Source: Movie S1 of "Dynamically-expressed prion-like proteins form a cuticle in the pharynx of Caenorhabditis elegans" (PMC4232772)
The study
The authors examine the cuticle lining the worm's pharynx, including the grinder, a tooth-like cuticular specialization in the terminal bulb at the posterior end of the pharynx that crushes bacteria. They measure the grinder during larval life, profile gene expression in staged molting and non-molting larvae, and test candidate genes.

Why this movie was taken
To follow the grinder in one living animal through the fourth larval stage (L4) to adult molt, which includes lethargus, when feeding stops. The companion still images are of wild-type worms; the movie's genotype is not stated separately. The worm is immobilized on an agarose pad with polystyrene nanoparticles and imaged at 63×. Single grayscale panel; no fluorescent marker is described. Images were captured at 3.75 per second and one in 36 kept (about 9.6 s apart), played about 300 times faster than real time. No clock or scale bar is visible in the frames supplied; orientation is not stated.

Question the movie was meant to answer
What, if anything, happens to the grinder's position, shape and size during this molt?

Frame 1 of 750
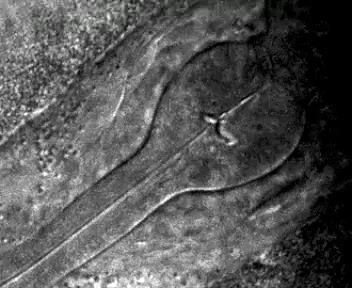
The pharynx is a muscular pump, and we are looking at its posterior part: the narrow isthmus widening into the terminal bulb, with the cuticle-lined lumen running down its axis. In feeding worms, radial contraction of the bulb muscles pulls on the grinder's cuticular plates, moving them against one another to break bacteria before the debris passes through the valve to the intestine. From other work, the pharyngeal muscles and other cells lining the lumen secrete this cuticle, and the pm6 and pm7 muscles underlie the grinder.

The molt poses a problem, because the tooth is an extracellular structure anchored to the muscle that drives it. To replace it, the cells must presumably release the old cuticle and build a new one while feeding is suspended. The movie tests whether the grinder moves, reshapes or changes size during that period.

At the start, one compact grinder sits in the middle of the bulb, its angled, refractile plates meeting on the lumen axis. The lumen is a thin line in front of and behind it, so the channel looks closed and the muscle relaxed. I see no separate second grinder. A single frame cannot show whether pumping has stopped, so lethargus remains unconfirmed.

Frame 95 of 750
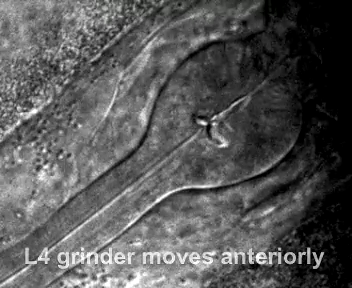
The L4 grinder is shifting forward inside the terminal bulb. Over about 15 minutes its plates edge along the lumen axis toward the isthmus, gradually and more slowly toward the end. The bulb outline drifts only slightly the same way, and relative to it the grinder advances by about 5% of the bulb's width, so most of the movement is the tooth sliding through the bulb; the authors' caption also reports anterior movement.

The plates stay together as one tooth. Within about five minutes the lumen lining behind them looks split into two strands, and later a faint extra contour lies well behind the lower plate. The old cuticle may be loosening from pm6 and pm7: in electron micrographs a thin space opens under the L4 grinder within five minutes of the last pump [PMC7239488]. A small focus change could also reveal a second edge, and I cannot yet call the extra contour a new grinder.

The isthmus lumen stays narrow in these frames, consistent with suspended feeding, but sampling every 9.6 seconds could miss brief pumps.

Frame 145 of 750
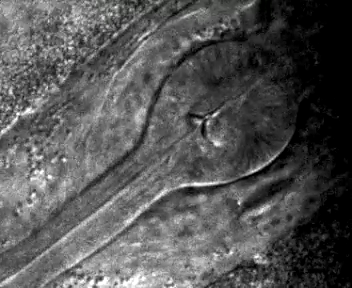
Over these eight minutes or so, the grinder's forward migration has paused or become too slow to resolve. The tooth and the bulb wall drift together toward the isthmus by about 2% of the bulb's width, so this displacement is movement of the whole pharynx, not new sliding of the grinder through the bulb. If the old cuticle is being freed from pm6 and pm7, the release is probably gradual, with the tooth still held in place for now.

The plates stay joined and similar in size. The lower one looks more curved late in the interval, and a mottled pale zone lies behind it, which could be matrix collecting beneath the old cuticle. However, the focal plane changes in the last sampled step, so neither is firm evidence of remodelling. The split lining behind the grinder persists until that step and then fades with the change of depth, so its loss says nothing about whether the cuticle is loosening.

Radial striations in the bulb fit its radially arranged contractile filaments. I see no opening of the lumen in the sampled frames, consistent with suspended pumping, and no second grinder.

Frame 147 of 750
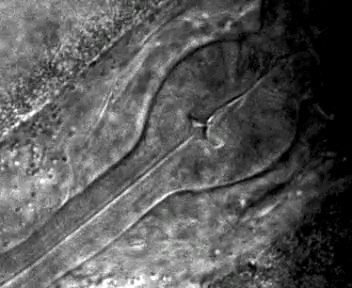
The grinder itself did not measurably move or change size in these roughly 19 seconds. The tooth keeps its place within the bulb while tissue throughout the field changes appearance together, so this is a return to a focal plane nearer the lumen axis, not a step in the molt.

That plane gives a better view of the cuticle. The isthmus lining runs as one narrow, continuous line up to the tooth, so the lumen is closed here and I see no sign of a pump. Behind the tooth, the lining again separates into two strands over a short stretch. They could be old cuticle lifting from the new lining, or simply two walls of the folded lumen.

The lower plate's rear edge curves into a thin hook around a pale area. This fits matrix or a new contour forming beneath the old plate, but it is not yet a distinct second grinder.

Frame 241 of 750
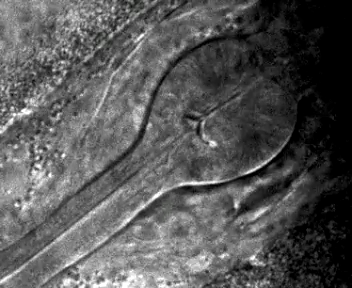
The L4 grinder resumes its forward creep, slowly. Over about 15 minutes its plates advance relative to the bulb wall by about 3% of the bulb's width, while the bulb's own outline ends almost where it began. The change builds up across the interval and is not confined to the early change in focal plane, so I read it as slow sliding of the tooth. The old tooth has not been shed and keeps much the same size, so any release from pm6 and pm7 still looks gradual.

The hook I described on the lower plate gives way early to a compact refractile tip, which then persists. The hook therefore probably depended partly on focal plane and is weaker evidence of a new contour than I suggested. Faint curved texture behind that plate could be secreted matrix or muscle, and I still see no second grinder.

Radial striations across the bulb show that the bulk of its contractile apparatus stays in place; they cannot show the fine attachments just under the cuticle. The bulb keeps its shape and no sampled frame shows the lumen opening, consistent with suspended pumping.

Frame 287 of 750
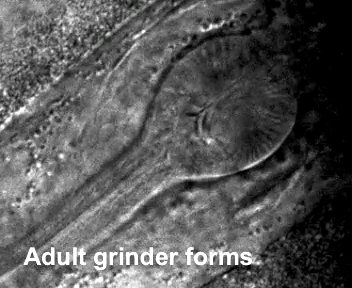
The authors' on-screen caption now says the adult grinder is forming, and the frames give cautious support. Over about seven minutes the lower plate, previously one main curved edge with a refractile tip, gains a second curved contour just behind it, running roughly parallel. It starts as a short dark line close to the lumen axis and lengthens outward over several sampled frames, as expected if pm6 and pm7 are secreting new cuticle beneath the old plate. Building behind the old tooth would let the muscle keep a cuticular lining throughout replacement.

Focus is the main alternative: the isthmus lumen and the lining behind the tooth fade while radial striations sharpen, so the plane is leaving the lumen axis and could itself double the edge. The new contour is therefore a probable early adult plate, not yet a complete tooth.

The old grinder is still moving forward through the bulb: the bulb wall drifts back while the tooth keeps its place, so relative to the muscle it gains about another 3% of the bulb's width. Formation apparently begins while the old tooth is being displaced and before it is cleared. No pump is visible in the sampled frames.

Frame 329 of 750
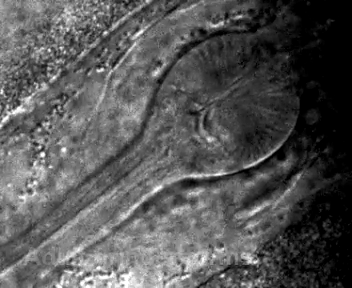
The probable adult plate persists behind the old lower plate, making new cuticle formation more convincing. Over nearly seven minutes the paired curved contours remain together, both when the isthmus lining is sharp and when it fades. A doubled edge caused only by focus should not survive those changes so consistently, so I now give less weight to that alternative. The rear contour looks slightly more separate by the end, but the difference is too small to count as measured growth.

If this is the adult grinder, pm6 and pm7 are probably adding matrix beneath a tooth that has not yet been discarded. The old plates stay in place within the bulb, apart from small shifts comparable to drift, so the overlap between old and new cuticle continues. I see a matching second contour clearly only on the lower plate; the upper plate's partner may be out of plane or not yet formed.

The muscle striations remain radial, and no sampled frame shows the lumen opening.

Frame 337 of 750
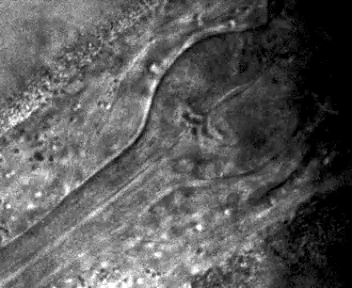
The old grinder and the probable adult plate behind it still overlap, and neither measurably moves or grows in these 77 seconds or so. The sudden change in the whole pharynx's appearance early in the interval is a shift in focal plane: the bulb wall reverses contrast and the radial muscle striations fade together. The view then holds steady, so no step of the molt took place.

The new plane is still informative. The old tooth appears as a cluster of dark pieces, with pale, angled contours just behind its lower part, supporting two cuticle layers, with pm6 and pm7 presumably building the rear one. The front pieces extend slightly toward the isthmus, but that could be another part of the same tooth coming into focus rather than forward sliding. Behind the grinder, the lining again shows two strands, which may be lumen walls or separating cuticles. I see no pump.

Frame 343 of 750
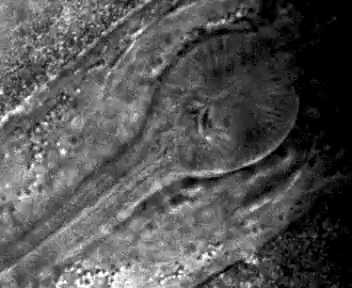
The molt takes no visible step in this minute: the old grinder and the probable adult plate stay together in the middle of the bulb, with no sliding beyond drift. The abrupt change is another shift in focal plane, since the bulb wall, isthmus and surrounding tissue all change together within a few frames.

The new depth shows the tooth as two narrow, roughly parallel contours separated by a dark gap, ending in a refractile tip. Paired edges at another level fit old cuticle lying over a newer layer from pm6 and pm7, although two facing plates of one grinder could look similar. The front pieces I described last time fade with this shift, favouring depth over forward sliding.

The muscle's radial striations, sharp again around the rear of the bulb, show that filaments there remain organized while the cuticle is probably being replaced. Closer to the grinder they need not be: electron micrographs from this molt show secretory vesicles interrupting the striations just beneath the cuticle [PMC7239488]. The lumen is too indistinct here to judge pumping or follow the two strands behind the tooth.

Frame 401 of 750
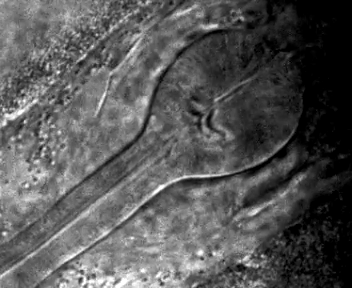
The old L4 grinder and the probable adult grinder still overlap, and the pair is now easier to read as two layers. Early in these nine minutes or so, focus returns to the lumen axis. At this level, dark pieces of the old tooth lie toward the isthmus, and just behind them a curved contour sweeps outward to a hooked tip. On the other side of the lumen a second dark bar sits behind the old upper plate, so the new layer now has a visible upper arm as well. Both arms persist through most later sampled frames, so I favour two cuticle layers over the facing plates of one grinder that I allowed last time.

The new lower contour reaches farther from the lumen axis than the L4 plate did, about 29% of the bulb's width against 22%, although the bulb itself has not grown. The replacement therefore looks larger from the time it can first be seen whole, in keeping with a grinder that is built to adult size and not stretched later.

The rear contour darkens by the end, which could mean pm6 and pm7 are still adding or compacting matrix, though focus varies. The old tooth does not slide forward beyond drift. I see no pump.

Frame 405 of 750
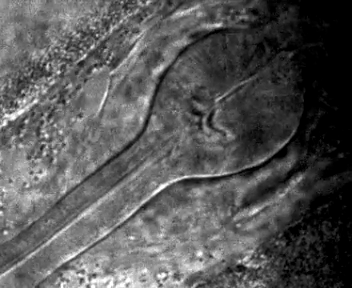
The old L4 grinder and the probable adult plate behind it did not visibly change in these 38 seconds or so. Partway through, the bulb wall, muscle striations and surrounding tissue lose definition together, then recover by the next sampled frame. That is a brief change in focal depth, from refocusing or a small movement of the worm, and not a step in the molt.

The excursion works as a short control. The tooth briefly looks like narrow, angled contours, then the dark front pieces and the curved rear contour with its hooked tip return in the same places within the bulb. Their shape therefore depends on depth, but the arrangement is reproducible, as expected of firm cuticle held in place. It does not by itself show which layer is new.

Any secretion by pm6 and pm7 is too slow to resolve here. The lumen lining is closed again at the end, and I see no pump.

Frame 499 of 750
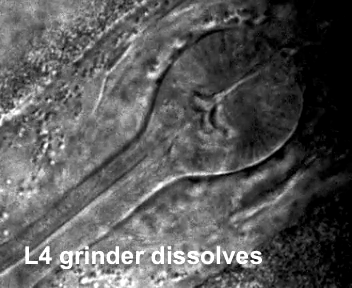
The old L4 grinder starts to break down while the new cuticle behind it stays in place. The authors' caption now says it dissolves, and the frames support this late in these 15 minutes. The dark front pieces hold their contrast for about ten minutes, then the old upper piece pales while the adult lower plate beside it stays equally dark. Focus shifts slightly too, so the loss is modest, but a change of depth alone should have dimmed both. Enzymes released into the closed lumen could be digesting the old matrix; the movie cannot identify them. In other work the secreted metalloprotease NAS-6 is required, digestion proceeds from the muscle side, and the resistant luminal layers are swallowed when pumping resumes [PMC7239488].

The adult grinder's upper arm becomes more continuous and joins the lining behind the tooth, forming a Y with the curved lower plate. New grinder and new lining therefore look like one sheet.

The old tooth does not advance any farther. Both layers creep slightly toward the intestine relative to the bulb wall, by about 2% of its width, which is near the limit of what I can separate from drift and changes in the bulb's outline. I see no pump.

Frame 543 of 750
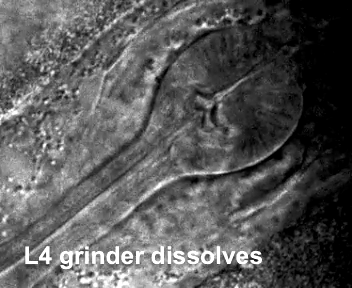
The old L4 grinder is being taken apart in place, slowly, while the new cuticle behind it holds its form. Over these seven minutes the old upper piece fades further and thins, whereas the adult lower plate next to it keeps its full contrast. Focus varies slightly, so I trust the direction more than the amount, but the comparison within the same frames favours real loss of old cuticle. The fragments in front of the lower plate change less and still remain, so digestion is uneven or unfinished.

The Y formed by the upper contour, the lower plate and the lining behind them persists in every sampled frame, as expected of a stable adult grinder with two visible arms.

Neither layer slides beyond drift. The bulb's striations stay radial, so the bulk of the muscle keeps its organization, although the fine attachments under the new cuticle cannot be seen here. I see no lumen opening, consistent with a muscle that is not pumping.

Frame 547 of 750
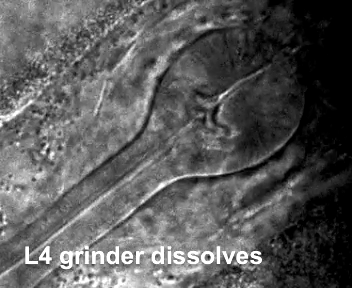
The old L4 grinder and the adult cuticle behind it show no lasting change in these 38 seconds or so, but a brief shift in depth helps separate them. Early on, the bulb wall reverses contrast and the muscle striations fade across the whole pharynx, so this is refocusing or a small movement of the worm, not a pump.

At that depth, one smooth contour runs from the lining behind the grinder around the lower plate, with irregular dark pieces in front. This fits a continuous new adult lining, probably secreted by the underlying muscles, with broken remains of the old tooth lying in the lumen.

When the plane returns, closer to the lumen axis, the Y and the hooked rear tip are back in place. The fragments in front of the lower plate look ragged, but the old upper piece is still faint. Its recent fading is therefore not simply a matter of focus. Any digestion is too slow to resolve here.

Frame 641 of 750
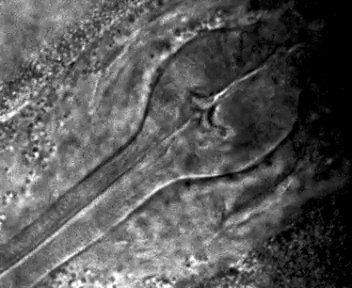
The new adult grinder holds its form while any clearing of the old L4 tooth remains slow. Over about 15 minutes, the Y formed by the upper contour, the curved lower plate and the lining behind them persists in every sampled frame. It shifts slightly toward the isthmus with the bulb wall, so this is drift of the pharynx and not renewed sliding of the tooth. Such stability fits firm adult cuticle anchored to pm6 and pm7.

Short dark fragments remain in front of the lower plate. They look a little smaller and less ragged at the end, as continued digestion in the closed lumen would produce, but the difference is close to the variation caused by focus. Some of the old tooth therefore probably remains, although the "dissolves" caption has gone.

The isthmus lining stays narrow up to the grinder, and I see no pump. Muscle striations are less distinct later, more likely through a change in depth than loss of filament organization.

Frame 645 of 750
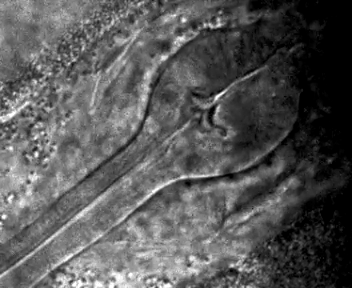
The new adult grinder and the remaining L4 fragments show no lasting change in these 38 seconds or so. Midway, the bulb wall, isthmus and surrounding tissue change appearance together, then recover by the next sampled frame. That is a brief change in depth, from refocusing or a small movement of the worm, not a pump or a step in the molt.

At that other depth, fine radial striations reappear in the rear of the bulb, so their earlier fading came from focus and the filaments away from the grinder remain organized. The Y also survives there, with the lower plate seen as narrow parallel contours, as expected if the adult cuticle extends through some depth of the bulb.

The dark fragments in front are back afterwards at much the same size, so any digestion is too slow to resolve here. The hooked tip of the lower plate looks crisper, but that is within focus variation and is not evidence of hardening.

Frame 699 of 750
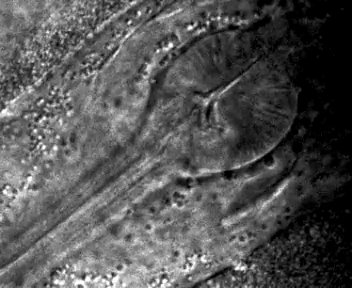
The adult grinder keeps its place in the bulb over these roughly nine minutes, with no sliding beyond drift, and I cannot show that more of the L4 tooth has been cleared. The whole pharynx and its surroundings change gradually together, with the isthmus walls blurring as granules beside the bulb sharpen. That is a slow drift in depth, perhaps from the worm settling or rolling slightly.

The Y survives throughout, its lower plate ending as narrow, nearly parallel contours, as in earlier shifts to this depth. The hooked tip and the dark fragments in front fade progressively, but they have gone and returned with focus before, so their fading is not evidence of dissolution.

The muscle's radial striations become crisp on both sides of the lumen, so most of the contractile apparatus has stayed in place while the cuticle was replaced. Its innermost edge may still need repair: in electron micrographs of this molt, the striations are broken up just beneath the new grinder for at least the first hour and are attached again once the young adult feeds [PMC7239488]. That repair, invisible here, could be one condition for pumping to resume. The lining behind the grinder remains narrow, and I see no pump.

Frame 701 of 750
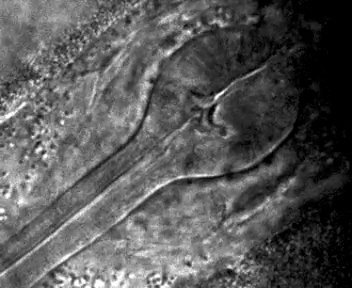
The adult grinder and the remaining L4 fragments show no real change in these 19 seconds or so. The pharynx wall sharpens and the surrounding granules blur within a single sampled step, so this is a return to a plane nearer the lumen axis, faster than any cuticle could be built or digested.

At this depth the lower plate again curves out to a hooked tip, and short dark pieces lie just in front of it. Their return confirms that the fading in my last note came from focus: some material that is probably old tooth still lies in the lumen, so clearing looks incomplete. A front ridge of the adult grinder itself could look similar.

The lining runs as a narrow line along the isthmus to the grinder and continues behind it, so the lumen is closed and I see no pump. The lining behind the grinder looks slightly more bent than before, but the change of depth could explain that.

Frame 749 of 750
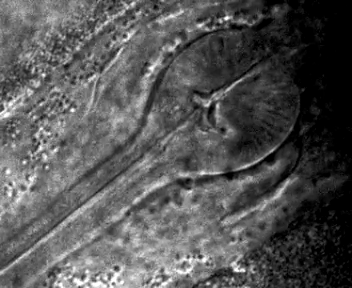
The adult grinder ends the movie in place in the bulb, with no slide or change in size over these last eight minutes or so. Its Y, made by the upper contour, the curved lower plate and the lining behind them, persists throughout, as expected of cuticle anchored to pm6 and pm7. The dark pieces in front of the lower plate last most of the interval, then reduce to a thin, faint arc. That could be the last old tooth being digested, but the bulb wall blurs and the muscle striations sharpen over the same minutes, so a slow drift in depth could explain much of it.

Across the movie, the L4 tooth moved forward, a replacement appeared behind it, and the old material faded without visibly leaving as a whole tooth. The replacement is also larger: its two arms span about 43% of the bulb's width, against about 34% for the L4 grinder at the start, while the bulb's width stayed the same. Replacement in place by a bigger grinder fits best. Complete clearing remains unproven; other work finds the last remnants swallowed when pumping resumes [PMC7239488]. The lumen stays closed, and I see no return of pumping.

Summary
The terminal bulb is a muscular mill: its radial muscle moves the grinder's cuticular plates against one another to crush bacteria. Because the tooth is attached to that muscle, replacing it means releasing the old cuticle and building new cuticle. Electron microscopy of this molt shows pm6 and pm7 filling with secretory vesicles to do so [PMC7239488]. At the start, one compact L4 tooth sits in the bulb. During the first 15 minutes (frame 95) it slides toward the isthmus by about 5% of the bulb's width, pauses, then creeps on, reaching about 12% by 51 minutes (frame 321). From about 41 minutes a second contour forms behind the lower plate (clear at frame 287), and by 55 to 64 minutes (frames 345 to 401) a new grinder with two arms and a hooked tip lies behind the old pieces. From about 75 to 90 minutes part of the old tooth fades while the new Y-shaped grinder persists to 120 minutes. I saw no pump in the sampled frames, as expected in lethargus, although brief pumps could fall between them.

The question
All three change. Position: the L4 grinder moves forward within the bulb (frames 1, 95, 241, 321), and the adult grinder forms behind it. Shape: one tooth becomes two layered contours (287, 329), then old pieces in front of a new two-armed grinder (401), then a Y with little material in front (641, 749). The fading supports the "dissolves" caption: the old upper piece loses contrast between about frames 465 and 560 while the adult plate beside it does not, and it stays faint when focus returns. Clearing is incomplete at the end. Size: the new grinder is larger. Tip to tip it spans about 43% of the bulb's width (401, 499, 641, 749) against about 34% for the L4 grinder (1, 95, 147), roughly a quarter more, while the bulb's width stays the same. It is already that large when first seen whole, and it does not grow measurably afterwards. This is one worm in single focal planes, but the figure agrees with the roughly 25% larger grinder diameter measured by electron microscopy [PMC7239488].

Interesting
1. The adult plate appears close to where the L4 plate began, relative to the bulb (frames 1 and 401), while the L4 tooth moved about 12% of the bulb's width forward. The muscle's attachment site may stay fixed while only old cuticle moves. Moderately confident; test by imaging tagged attachment and cuticle proteins together in 3D.

2. Old and new layers overlap for an hour or more, and no whole tooth is seen leaving. The old cuticle may be digested locally while the new layer is protected. Confident about the overlap and partial fading; digestion is not seen here, but loss of the protease NAS-6 leaves the L4 cuticle undigested while the adult grinder still forms [PMC7239488]. Test by filming *nas-6* mutants in the same way, with a tagged L4 cuticle protein and z-stacks.

3. Radial striations remain visible in the bulb muscle in frames 287 and 749, so most of the filaments stay assembled. Yet electron microscopy shows them interrupted in the half micrometre beneath the grinder during lethargus [PMC7239488]. The muscle may turn only its inner edge over to secretion, and repair of that edge may set when feeding resumes. Fairly confident about the striations, speculative about the timing; test with tagged myosin and attachment proteins in recordings continued until pumping resumes.

